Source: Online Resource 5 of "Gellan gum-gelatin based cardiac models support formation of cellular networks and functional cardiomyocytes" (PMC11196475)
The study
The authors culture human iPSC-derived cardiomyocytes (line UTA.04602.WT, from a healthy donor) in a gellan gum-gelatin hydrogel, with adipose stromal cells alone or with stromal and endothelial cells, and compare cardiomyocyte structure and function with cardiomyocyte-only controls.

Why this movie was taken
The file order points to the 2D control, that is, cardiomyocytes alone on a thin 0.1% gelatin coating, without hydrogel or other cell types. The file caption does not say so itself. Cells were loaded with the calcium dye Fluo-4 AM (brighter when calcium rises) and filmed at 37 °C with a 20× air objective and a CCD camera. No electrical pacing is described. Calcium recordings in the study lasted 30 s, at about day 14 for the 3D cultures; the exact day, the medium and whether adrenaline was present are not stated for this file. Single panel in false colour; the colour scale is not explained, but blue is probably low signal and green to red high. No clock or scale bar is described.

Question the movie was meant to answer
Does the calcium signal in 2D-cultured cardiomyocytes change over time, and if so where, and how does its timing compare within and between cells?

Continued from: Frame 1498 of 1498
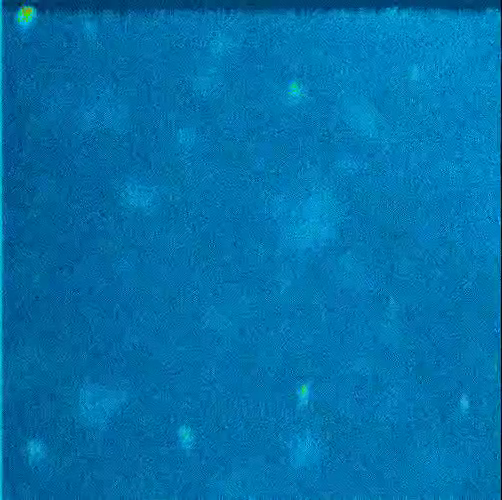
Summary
These are probably spontaneously beating cardiomyocytes. Depolarisation admits calcium through L-type channels, ryanodine receptors release more from the stores, and SERCA and sodium-calcium exchange clear it. The movie shows only the Fluo-4 result and the movement that follows; the mechanism is known from other work. The layer fires 24 joint transients, each followed by full diastole, and none is skipped. Nearly the whole field rises, including the dim cells on the left. Each beat is also a contraction: spots that do not flash are pulled aside, most strongly 0.1 to 0.2 s after the calcium upstroke, and slide back. In other iPSC-derived cardiomyocytes, too, contraction begins only after calcium starts to rise [PMC5754453].

If the file lasts 30 s, each transient rises in about 0.1 s and is near half height for about 0.2 to 0.3 s. Intervals are about 1.28 s over the first seven, shorten to 1.04 s near frame 940, stay at 1.06 to 1.12 s until frame 1107, then jump to 1.32 s and lengthen to 1.38 s by the end. The mean rate is 49 beats per minute. Transient height shows no clear trend, so rate changes without a visible change in release.

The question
Yes, calcium changes over time, together almost everywhere. Averaged over the beats, the half-rise at all measured places falls within about 0.02 s, with no resolved gradient. Video compression and 0.06 s sampling could hide a delay of that order. A companion recording from the same study shows cells firing at different rates, so asynchrony can be seen with this method when it exists. Gap-junction coupling is the likeliest explanation here. Conduction of about 5 cm/s reported for stem cell-derived cardiomyocytes [PMC9031673] would cross a few hundred micrometres in under 0.02 s, too fast to see.

Decay does differ. Dim patches toward the right edge keep more of their transient than the elongated cell and compact sites (952, 1006, 1117, 1189). The lower compact site looks long-lasting only because it is so bright; as a share of its transient it falls with the elongated cell's body. Within that cell, the bright end usually recovers sooner than the body (898, 1117, 1384), without a resolved wave. The uncalibrated colour scale limits these comparisons. Cell borders, the leading cell and the unconfirmed 2D condition remain open.

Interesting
1. The rhythm speeds up gradually, then slows in a single step after frame 1107 and stays slow. Control could have passed to another pacemaking group, or the coupled calcium and membrane clocks could have reset; both clocks regulate the rate in these cells [PMC13466060]. I am confident of the pattern, if frames are evenly timed, but not of the cause. Fast voltage and calcium mapping over several minutes, at different light doses and with ivabradine or low-dose ryanodine, would test this.

2. Recovery is slow in dim patches and fast at one end of the elongated cell. This could mean regional differences in SERCA or exchanger, out-of-focus overlap, or contraction moving the bright end. The patch difference is moderately certain, the end difference less so. Ratiometric dye, raw intensities, a contraction blocker and later SERCA2 staining would separate these.

3. The corner spot, the central patch and several diffuse patches brighten little with the beat, yet at least the corner spot and two small spots are moved by it. They may be non-myocytes, dying cells or trapped dye attached to a contracting layer. Troponin and viability staining, with ionomycin at the end, would identify them.

